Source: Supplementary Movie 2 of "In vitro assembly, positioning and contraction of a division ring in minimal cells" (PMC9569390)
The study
The authors enclose E. coli division proteins in cell-sized lipid vesicles (POPC/POPG), either purified or made inside by cell-free expression, and study how they organise. No living cells are filmed. FtsZ is a filament-forming protein; MinC, MinD and MinE are the Min system, which regulates where FtsZ assembles in bacteria.

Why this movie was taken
It belongs to the purified-protein experiments combining both systems with a macromolecular crowder (50 g/L Dextran70). FtsZ-Venus-mts (green) carries its own membrane-targeting sequence, so no FtsA is needed. mScarlet-I-MinC (magenta) reports the Min proteins; MinD and MinE are unlabelled. Colours follow the related kymograph; one figure legend gives them reversed. Usual mix: 2 µM FtsZ-Venus-mts, 0.5 µM MinC, 3 µM MinD and MinE, with ATP and GTP. Single merged confocal panel, probably a maximum projection of a z-stack, with one large vesicle and parts of neighbours. Clock is mm:ss, 00:00 to 29:31, about 16 s per frame. Scale bar length not known here.

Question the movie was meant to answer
How are FtsZ and MinC distributed in the vesicle over time, and how do the two relate?

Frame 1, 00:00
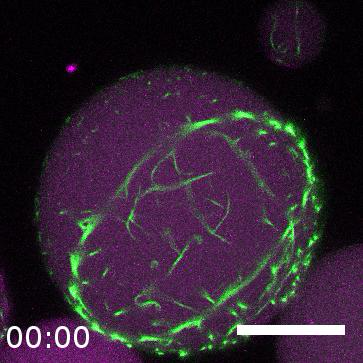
This vesicle is a stripped-down bacterial division site. FtsZ binds GTP and polymerises into filaments that treadmill, and FtsZ-Venus-mts carries its own targeting sequence, so they can attach directly to the lipid; Dextran70 should favour bundling. The Min proteins supply the spatial cue. In E. coli, ATP-bound MinD binds membrane and recruits MinC, which antagonises FtsZ assembly, as well as MinE, which triggers ATP hydrolysis and releases MinD; the cycle produces travelling or pole-to-pole patterns. The experiment asks whether such a cycle can place FtsZ in a container far larger and rounder than a bacterium.

At the start, FtsZ is already assembled and unevenly distributed. Thick bundles join into a nearly continuous loop around one side of the vesicle, with branched, curved filaments inside the loop and short pieces beside it, while the opposite cap holds only faint specks. The projection flattens the vesicle, so those inner filaments probably lie on its near or far membrane rather than in the lumen. MinC is nearly uniform, with no clear membrane patch or wave, suggesting that most is dissolved in the lumen. The sparse cap could reflect earlier Min activity or simply bundles coalescing elsewhere; one frame cannot decide.

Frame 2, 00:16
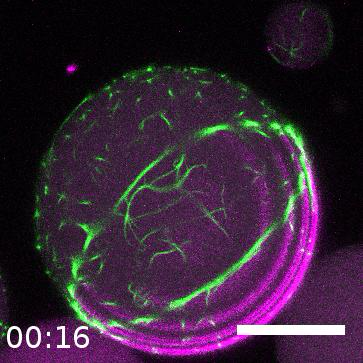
The Min system has switched from dissolved to membrane-bound within one frame interval. MinC now coats the cap beyond the lower side of the FtsZ loop, and the lumen looks slightly dimmer, as expected if the cap draws on the dissolved pool. MinD-ATP, unlabelled here, probably binds this membrane cooperatively and brings MinC with it. The nested MinC arcs are most likely one coated cap cut at successive z-planes, not separate waves.

FtsZ responds in opposite ways at the two caps. Most short pieces under the new MinC coat have gone, leaving a few specks, while short filaments have multiplied across the MinC-poor cap. MinC probably shortens filaments there, and the freed subunits can reassemble where inhibition is low. The thick loop persists between the caps, perhaps because bundles resist MinC or exchange subunits slowly. The sparse cap at 00:00 now looks more like a trace of recent Min occupancy, suggesting pole-to-pole oscillation, though a return must be seen.

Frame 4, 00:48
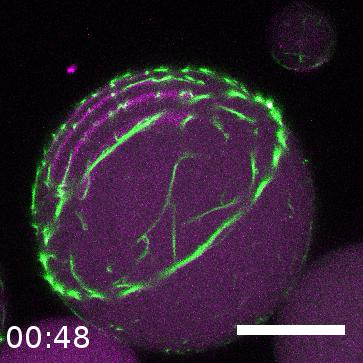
The Min proteins have swapped caps, so the pole-to-pole oscillation suspected earlier is now directly supported, although a full cycle has yet to be seen. MinC stayed on the first cap through 00:32, when the remaining FtsZ specks there disappeared. By 00:48 it has left that membrane and coats the opposite cap, still more weakly. MinE-stimulated ATP hydrolysis probably released MinD and MinC, which rebound across the vesicle where MinE was scarcer.

FtsZ lags behind this switch. Its filaments on the newly coated cap had thickened and lengthened while MinC was away and still overlap the fresh coat, so disassembly probably takes longer than MinC binding. On the vacated cap, only faint FtsZ pieces are present, perhaps the start of regrowth.

The thick loop survives the handover but has shifted away from the first MinC cap. Trimming on that side and growth on the other could move it, though rotation of the vesicle could contribute. The fine network inside the loop has thinned to a few longer strands, consistent with filaments joining or turning over.

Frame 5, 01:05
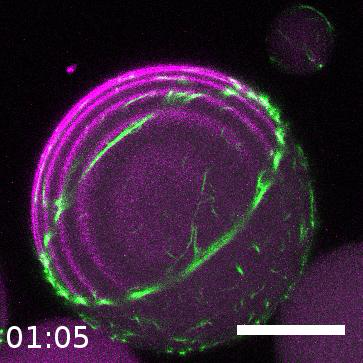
The Min proteins have completed their build-up on the second cap, and FtsZ there is coming apart. MinC, faint at 00:48, now coats this membrane densely and overlaps the nearer side of the FtsZ loop, as expected from cooperative MinD binding that keeps recruiting MinC. The filaments that overlapped the fresh coat have mostly disappeared within about 16 s, which supports the lag suggested earlier; disassembly may also need MinC to pass a threshold density. The side of the loop that lies inside the coat survives, but as thinner and more broken bundles, so bundling seems to slow MinC's effect without preventing it.

On the vacated cap, FtsZ has reassembled into many short, scattered filaments, probably partly from subunits freed on the other side. Both caps have now lost FtsZ under MinC, and the first has regained it after MinC left.

The loop persists between them and has shifted slightly back toward the MinC-free cap. This reversal favours trimming and regrowth over steady vesicle rotation, though the shift is small.

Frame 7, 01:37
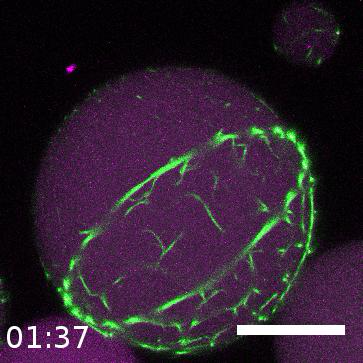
The Min proteins have let go of the second cap and returned to solution, a state much like 00:00: MinC is even through the lumen and that cap holds only FtsZ specks. This suggests a cycle of about 1.5 min, although rebinding to the first cap has yet to be seen. The dense coat persisted through 01:21 and was gone by 01:37, so release, probably by MinE-stimulated ATP hydrolysis, is complete within one 16 s interval.

FtsZ cleared from the coated cap by 01:21, and the whole loop moved away from it, its MinC-facing side furthest. Trimming by MinC could displace that side, though bundle sliding or some vesicle rotation could contribute. On the MinC-free cap, short filaments have grown into longer, branched strands, probably using freed subunits and joining under crowding. The faint specks on the vacated cap may be early regrowth.

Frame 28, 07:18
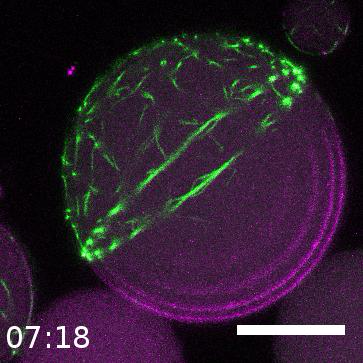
The Min oscillator now holds FtsZ in a band close to midway between the poles, much as time-averaged MinC inhibition places the ring in E. coli. MinC has rebound to each cap in turn, about 100 s per cycle, close to the period estimated earlier. The current frame catches its coat fading from one cap: FtsZ there is nearly gone, while the opposite cap carries a dense mesh of short filaments. These filaments are rebuilt every cycle, but the thick bundles between the caps persist, probably because MinC stays sparser there and bundles disassemble slowly.

The wide loop of 01:37 closed into an almost straight, edge-on line by 03:15, within one Min cycle, and has alternated since between one line and the two parallel bundles seen now, its near and far sides. Trimming from both poles could align it across the Min axis, but the vesicle moved by about a third of its radius between 02:26 and 04:03 and may have turned. The bright dots at the ends are probably bundles sampled at separate z-planes. The membrane shows no inward furrow, so the FtsZ is positioned but not visibly constricting.

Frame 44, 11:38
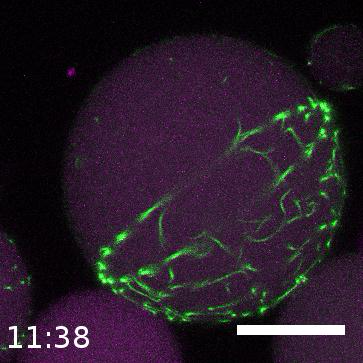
The Min oscillator keeps its rhythm of about 100 s and still rebuilds FtsZ on alternate caps, but the band it positions is not rigid. MinC has just left the cap it coated, which is almost bare, while the opposite cap is full of filaments. The band sways each half-cycle toward the MinC-free cap and back, and one cycle earlier, at this same phase, its two bundles lay almost on one line. The vesicle stays in place, so trimming and regrowth at the band's edges probably drive this sway, though bundle sliding could contribute.

FtsZ is now more loosely arranged than a cycle ago. The bundle nearer the filled cap has frayed into curved strands that merge with longer, branched cap filaments, and the other fades mid-span, perhaps partly through z-sampling. Crowding may be joining cap filaments to the band before MinC returns; one cycle cannot show whether this lasts.

The membrane is not furrowed, but neither is it quite round. Beside the band it flattens on whichever cap carries FtsZ, leaving blunt corners where the band meets it, and it rounds up again when the filaments go. FtsZ filaments may be stiffening or pulling that cap, although Min binding on the other could also shift membrane tension.

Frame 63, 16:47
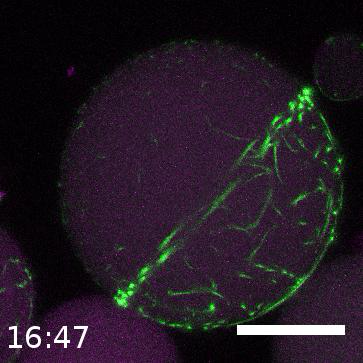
The Min system has kept the FtsZ band near mid-vesicle while its two sides repeatedly part and close. The loose arrangement of 11:38 returned at 13:16 and again, more splayed, at 15:10, each time just after MinC left the same cap. In the latest cycle the bundles instead lined up into one nearly straight line under the MinC coat on that now sparse cap, as a ring seen edge-on would, and they still run close together. One such closure cannot show that the ring has tightened.

Over the latest cycle, MinC seems to prune the band. Under each coat, the side facing MinC lost side branches, leaving smoother strands, while filaments grew on the uncoated cap. Branches now join the band again on the filament-filled side, so fraying probably recurs whenever MinC is away. Thick bundles probably outlast each coat and collect or align filaments under crowding.

The band and the MinC caps stayed aligned with each other while both turned about 7° from their 11:38 orientation; axis drift or vesicle rotation could explain this. The membrane still shows no inward furrow, only the alternating flattening on the FtsZ-filled side.

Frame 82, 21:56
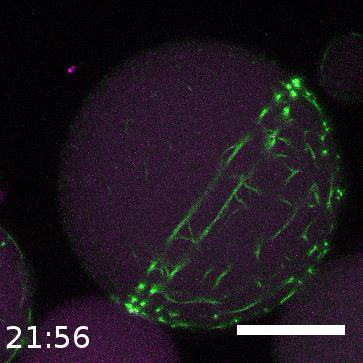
The Min system still corrals FtsZ into a mid-vesicle band after three more cycles of about 103 s, slightly longer than the 98 s of the opening minutes. One cycle before now, the two bundles again lay nearly on one line; they separated under one MinC coat, converged under the opposite coat, and have reopened as MinC left. Their spacing therefore reports the loop's changing position or tilt, not steady compaction.

As the bundles part, the z-sampled dots at their ends also split into two rows. This suggests that the loop's near and far sides shift relative to each other, probably because MinC trims them unevenly, although whole-loop tilting is possible.

Both bundles are straighter than at 16:47. Side branches lie mainly toward the filament-filled cap, supporting pruning on the side MinC just left. The band has turned about 8° further, with the MinC caps turning beside it. The membrane is flattened beside the band on the filament-filled side and smoothly curved on the bare side, but repeated positioning has produced no visible inward constriction.

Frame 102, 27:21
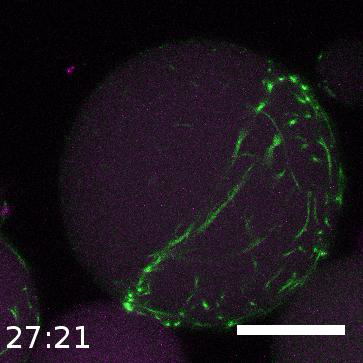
The Min oscillator still places FtsZ near mid-vesicle, but it is slowing, and its latest coat left the band bent. The three cycles since 21:56 averaged about 108 s, against about 98 s at the start, so the drift exceeds the 16 s sampling error even though single cycles do not. ATP depletion or altered Min activity could cause it. MinC was coating the now filament-filled cap at 25:43, moved to the opposite cap and has now dissolved.

FtsZ stayed in two straight bundles through most of this cycle, then converged into one line under the last coat. Instead of reopening in parallel as MinC left, the band now bows toward the filament-filled cap. One end remains compact at the membrane, while the other has splayed into separate strands. MinC probably trimmed the band unevenly, letting weakly joined bundles slide or curve along the membrane, though z-sampling may exaggerate the gaps. One frame cannot show whether this lasts. The membrane keeps its flattened, FtsZ-filled side and shows no inward furrow.

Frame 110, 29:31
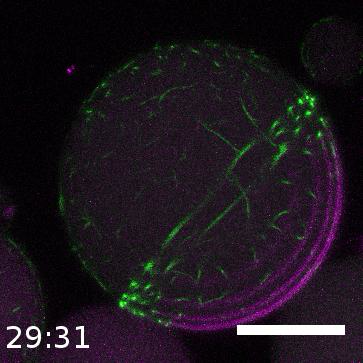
The Min oscillator is still running at the end of the movie, at about 110 s per cycle, continuing the gradual slowing. ATP depletion is one possible cause, untested here. MinC now coats the opposite cap, where FtsZ has broken into short pieces but not yet cleared, while the vacated cap is already regrowing scattered filaments.

The bent band at 27:21 did not last. FtsZ was back in two straight bundles by 27:53, merged into nearly one line under the next coat, then parted as MinC left. The bundles are now fainter mid-span, with strands branching steeply toward both caps and linking them, perhaps because filaments grow out from the band faster than MinC prunes them during handover. General dimming is mostly bleaching: MinC has lost about half its signal here and in a neighbouring vesicle alike.

FtsZ and MinC thus alternate on the caps, leaving FtsZ densest between them. The membrane flattens on the FtsZ-filled side but never furrows, so positioning has not led to visible constriction.

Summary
The Min proteins and FtsZ share the membrane of this nearly round vesicle as oscillator and target. MinD-ATP (unlabelled) probably recruits MinC, MinE releases both, and MinC clears the membrane-targeted FtsZ. At 00:00 MinC was dissolved and FtsZ formed a wide, off-centre loop. MinC coated one cap at 00:16 and the other by 00:48–01:05, and had redissolved by 01:37. This pole-to-pole cycle continued to 29:31, with short FtsZ filaments disappearing under each coat and regrowing on the vacated cap.

The loop closed into a band near mid-vesicle by 03:15, within about two Min cycles, while the vesicle also moved; after that it appeared as one line or two bundles. The band swayed toward the MinC-free cap each half-cycle, and its bending at 27:21 did not last. Trimming from both sides probably positioned it, although vesicle movement may have helped turn it into view. The membrane flattened beside the band on the FtsZ-filled side but never visibly furrowed.

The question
FtsZ and MinC alternate on the caps, out of phase, while FtsZ stays most concentrated between them. At 01:05 MinC covers one cap as filaments regrow on the other; 07:18 and 29:31 show the coat on the opposite cap. At 21:56 MinC is dissolved, one cap is nearly bare and the other full of filaments. Each cap received 17 MinC coats. FtsZ peaked just before a coat, lingered under its onset, was almost gone within about 16 s, and regrew over the 16–50 s after release. The movie answers the distribution question clearly. It answers the relationship only partly, without a MinC-free control: elsewhere MinDE alone repositioned FtsA-anchored FtsZ and dynamic FtsZ-YFP-mts rings, but not static FtsZ-YFP-mts networks (PMC9262947).

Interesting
1. The oscillator slows gradually, from about 98 s to about 108 s per cycle on both caps. The trend is clear although single cycles are blurred by 16 s sampling. ATP depletion or MinE inactivation could cause it; ATP regeneration or fresh MinE would separate these. The dimming coats are mostly bleaching, since a neighbouring vesicle lost the same share of MinC signal.

2. FtsZ bundles outlast MinC coats that remove short filaments. Bundling may slow subunit loss, or MinC may simply be sparser at mid-vesicle. The persistence is clear, the cause uncertain. Varying Dextran70 and measuring FtsZ recovery after bleaching in bundles and cap filaments would test this.

3. The membrane beside the band loses roughly a fifth of its curvature whenever that cap carries FtsZ, making blunt corners at the band's ends that switch sides with the cycle. FtsZ may pull or stiffen the membrane, or Min binding may change its tension; Min oscillations alone can deform vesicles (PMC6823393), and FtsZ-YFP-mts deformed deflated vesicles but not visibly tense ones (PMC8175707). Repeating this in deflated vesicles, with and without FtsZ, would distinguish these.

4. The Min axis drifts but stays locked to the band: both turned about 15° between 07:18 and about 22:00, then partly back. In the FtsZ-free Movie 1, some vesicles circle, reverse or switch mode, though one oscillates pole to pole for many minutes, and the crowder differs. FtsZ might stabilise the axis, but vesicle rotation or surface contacts could also move both. A marker fixed in the membrane, with and without FtsZ, would tell.

